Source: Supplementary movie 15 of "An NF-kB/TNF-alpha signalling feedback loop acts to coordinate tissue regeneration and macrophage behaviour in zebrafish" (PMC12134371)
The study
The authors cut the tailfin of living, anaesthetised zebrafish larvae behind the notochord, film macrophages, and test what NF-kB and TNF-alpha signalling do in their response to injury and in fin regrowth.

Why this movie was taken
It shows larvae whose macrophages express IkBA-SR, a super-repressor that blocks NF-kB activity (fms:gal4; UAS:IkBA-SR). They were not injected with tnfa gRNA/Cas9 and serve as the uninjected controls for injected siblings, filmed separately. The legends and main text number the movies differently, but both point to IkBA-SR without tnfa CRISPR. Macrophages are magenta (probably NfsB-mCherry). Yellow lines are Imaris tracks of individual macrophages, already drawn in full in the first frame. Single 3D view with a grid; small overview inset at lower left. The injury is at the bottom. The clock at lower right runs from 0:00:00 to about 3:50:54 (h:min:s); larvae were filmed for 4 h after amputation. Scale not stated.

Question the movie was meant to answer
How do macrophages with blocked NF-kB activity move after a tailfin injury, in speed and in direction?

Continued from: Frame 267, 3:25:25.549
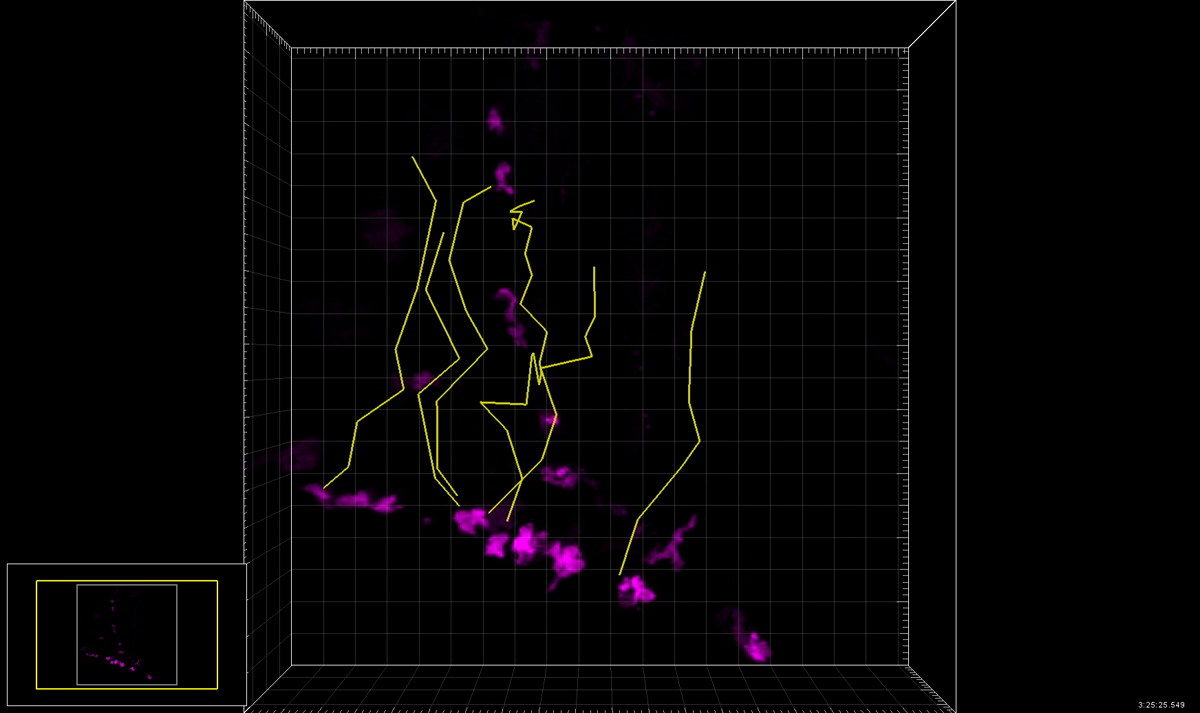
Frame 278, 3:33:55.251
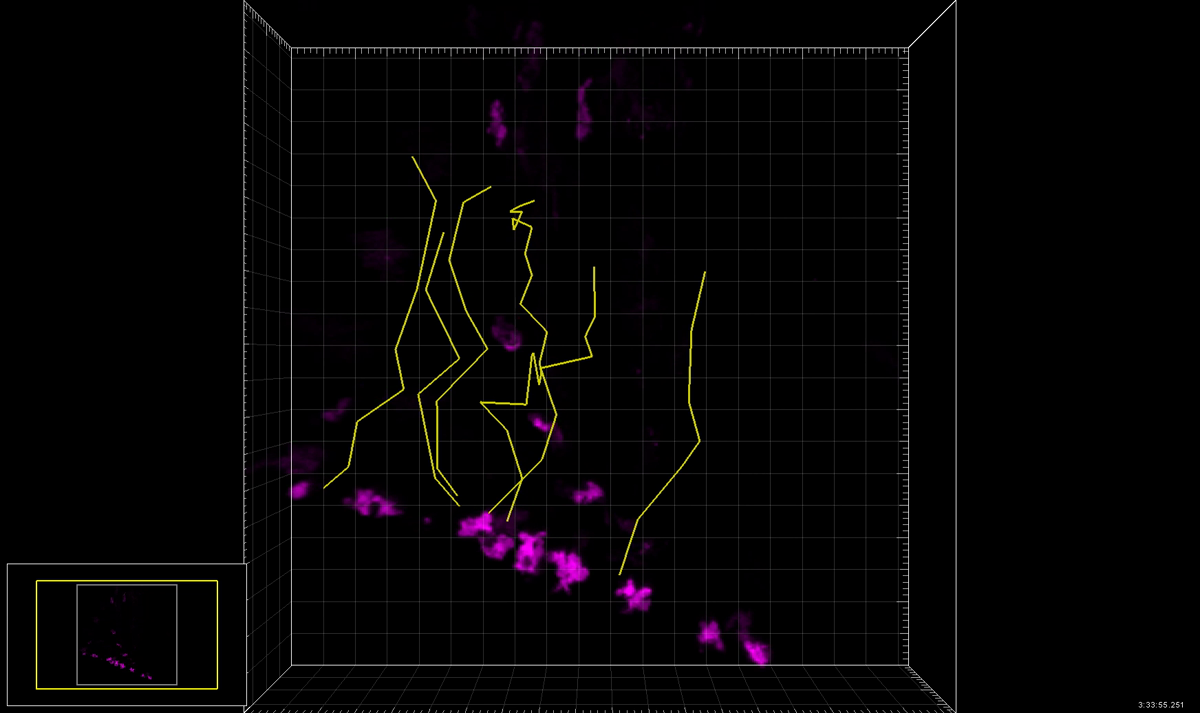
Macrophages with blocked NF-kB can still complete recruitment more than three and a half hours into the recording. The trunk cell opposite the flank draws its three arms into a slender body, then gathers into a short-armed one between the outlying cell and the rest of the row. It gains nearly three grid squares woundward and about one outward, of which roughly two and one half-square are its own, because the tissue slides the same way. Its earlier reversals delayed arrival without preventing it. Whether it stays is not yet clear.

The upper mid-fin cell pulls in and becomes a small ring; it only keeps pace with the sliding fin, so it has rounded up rather than completed a step. The dim flankward cell instead runs over two squares outward and at most one woundward, so headings remain mixed.

From the trunk, a slender macrophage advances well over a square in the last update. It appears in the lane where the retreating cell left, so it may be that cell returning rather than a newcomer. The two earlier ones near the midline give way to a single elongated body, through retreat or overlap. In the row, the flank chain breaks and central cells reshape in place, so contacts turn over during retention.

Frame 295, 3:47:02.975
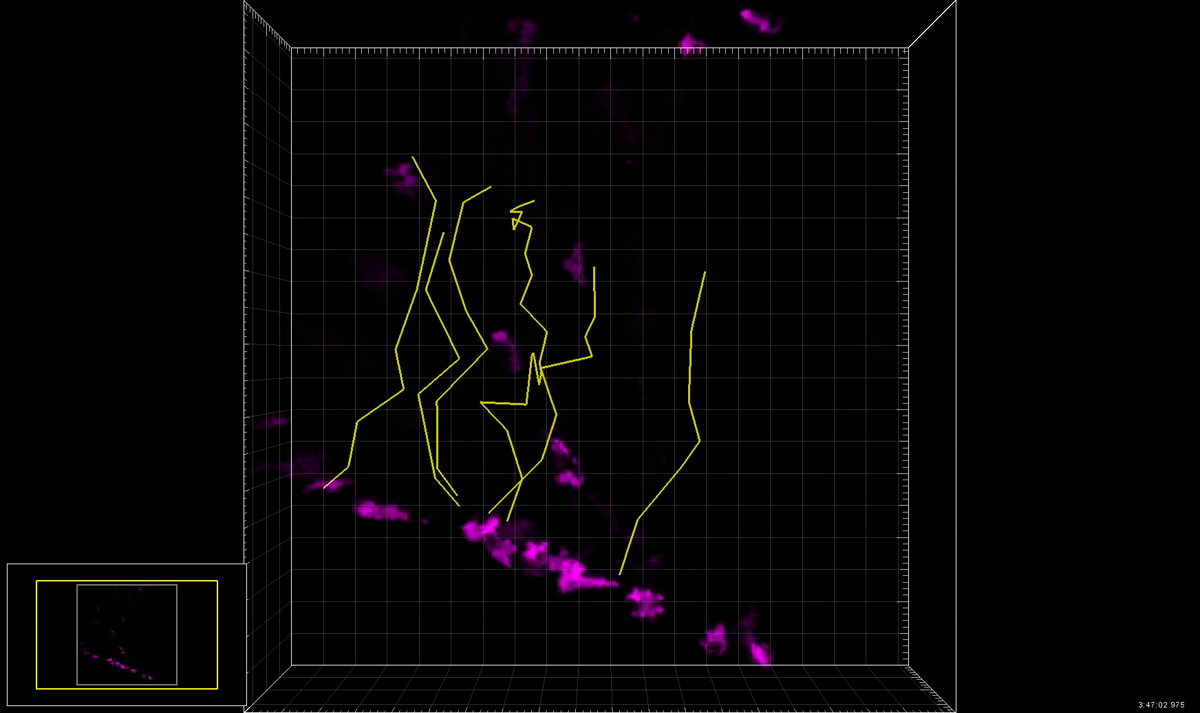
Macrophages with blocked NF-kB still crawl fast and straight late in the recording: the slender trunk cell in line with the mid-fin gains nearly five grid squares woundward in 13 minutes. Dim stationary bodies show the upper fin sliding about 0.7 square the same way, so the cell's own run is about four squares, somewhat slower than the quickest first-wave cells. Motility has therefore not run down, and the varied headings probably reflect cues or tissue paths around each cell. Its neighbour from the trunk advances only about one square of its own but runs three outward, and two bright macrophages appear at the trunk edge, so supply continues.

The trunk cell that reached the row opposite the flank stays and elongates, supporting retention after arrival, and the outlying cell holds beside it. At the other end of the row, the outermost flank cell stretches out and slips nearly a square inward. Two mid-fin cells reach toward each other and form a thin chain, then shorten into separate bodies just short of the row, probably through brief contact.

In the row, one cell extends a long arm toward its neighbour on the side away from the flank while its body stays put. Without NF-kB-competent cells alongside, normal speed cannot be claimed.

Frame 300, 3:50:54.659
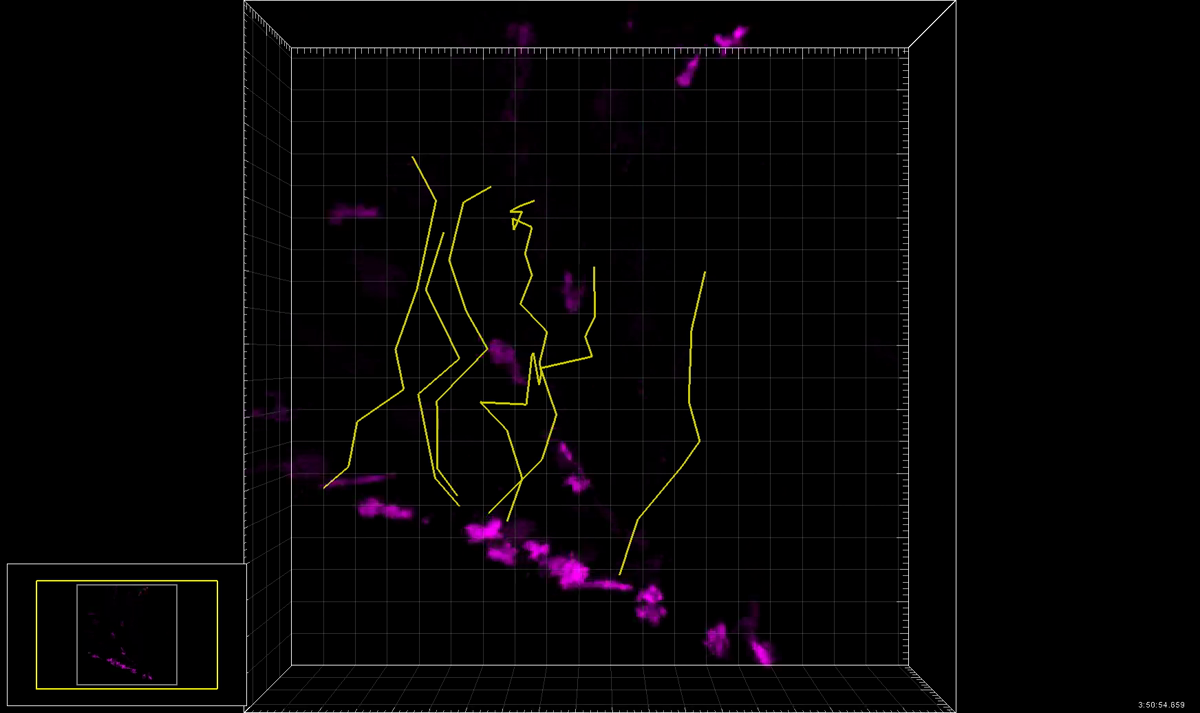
Macrophages with blocked NF-kB are still crawling and entering from the trunk when the recording ends, nearly four hours in, so the block has abolished neither late motility nor supply. In one image update, the slender trunk cell gains nearly one grid square woundward, slower than its recent run. Its neighbour gains about one but slides one and a half outward and lies crosswise, so headings still differ. The two bright trunk-edge macrophages each advance up to one square, one also moving inward.

Near the wound, the cells reshape more than they travel. The outermost flank cell thins into an inward-pointing bar, and the upper mid-fin cell broadens in place. The row cell's long arm now reaches the neighbour it was pointing at but looks almost detached from its body, so it may be a slender separate cell rather than the protrusion I described.

Overall, recruitment and local retention persist, with early runs mostly direct and later ones more varied. Whether speed or directionality differs from NF-kB-competent or tnfa-edited macrophages needs those comparisons.

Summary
After the tail is cut, wounded tissue releases early signals such as calcium waves, hydrogen peroxide and chemokines, and macrophages polarise their actin and crawl toward the cut. Here the repressor should hold NF-kB in check, though no readout confirms it. Scattered macrophages (0:00) start wound-directed crawling within 9 minutes, and a stream from the trunk follows by 0:18. By 0:36–0:46 many have stopped in an oblique row, probably just short of the cut, and a second wave joins between about 0:48 and 0:57. From about 1:27, courses vary more: some cells stall, zigzag or reverse, yet several recover. One trunk cell backs off by 2:33, turns woundward by 2:55 and reaches the row by 3:34. Row cells extend, compact and exchange contacts but mostly stay. Another cell still runs fast and straight around 3:47, and new macrophages keep entering until the end. Several dim bodies never crawl and are probably pigment cells. From about 3:12 these landmarks show the upper fin sliding woundward by over two grid squares, much less near most of the row, so late distances include tissue movement. Two signal losses, ending at 2:15 and 2:37, were imaging lapses, because the cells reappeared in place.

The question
The movie answers this partly. Macrophages with blocked NF-kB move quickly and mostly toward the wound: one early cell covers about four grid squares in nine minutes (0:00–0:09), and a late one about four in thirteen (3:34–3:47) once tissue slide is subtracted. All six drawn tracks end nearer the wound. The lone track is nearly straight, while the mid-fin tracks zigzag or swing sideways; one mid-fin track may switch cells where two come close (about 1:13). Frames from 0:09 to 0:57 show this best; later frames (1:27–3:34) show mixed headings and stalls that the tracks largely omit. Continued recruitment fits earlier work in which an NF-kB inhibitor lowered the number of tnfa-positive macrophages at a fin wound but not the number recruited (PMC8032883). Speeds in micrometres cannot be given without a scale, and one larva without NF-kB-competent or tnfa-edited siblings cannot show whether speed or directionality is changed.

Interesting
1. Macrophages stop in an oblique row and remain for hours while still reshaping (0:46–3:50). This could reflect a cue maximum, adhesion or a tissue barrier. I am confident of the retention, not its cause. Label wound epithelium and matrix, then re-wound nearby to see whether row cells leave.

2. Late macrophages reverse and then run woundward again (2:33–3:34), while another runs straight (3:34–3:47). Local cues probably vary, with motility intact. I am moderately sure; image updates every four to five minutes hide turns. Film faster with an actin or PI3K-activity reporter, alongside a calcium reporter, since calcium release rather than reactive oxygen was needed for macrophage recruitment in cut fins (PMC8032883).

3. Macrophages from both waves use similar routes: two tracks run almost parallel, and second-wave cells follow earlier paths (0:57). Tissue corridors, or trails left by earlier cells, could guide them. I am unsure, because a shared target alone could align routes. Image fin matrix and vessels, and ablate leading cells to see whether followers change course.

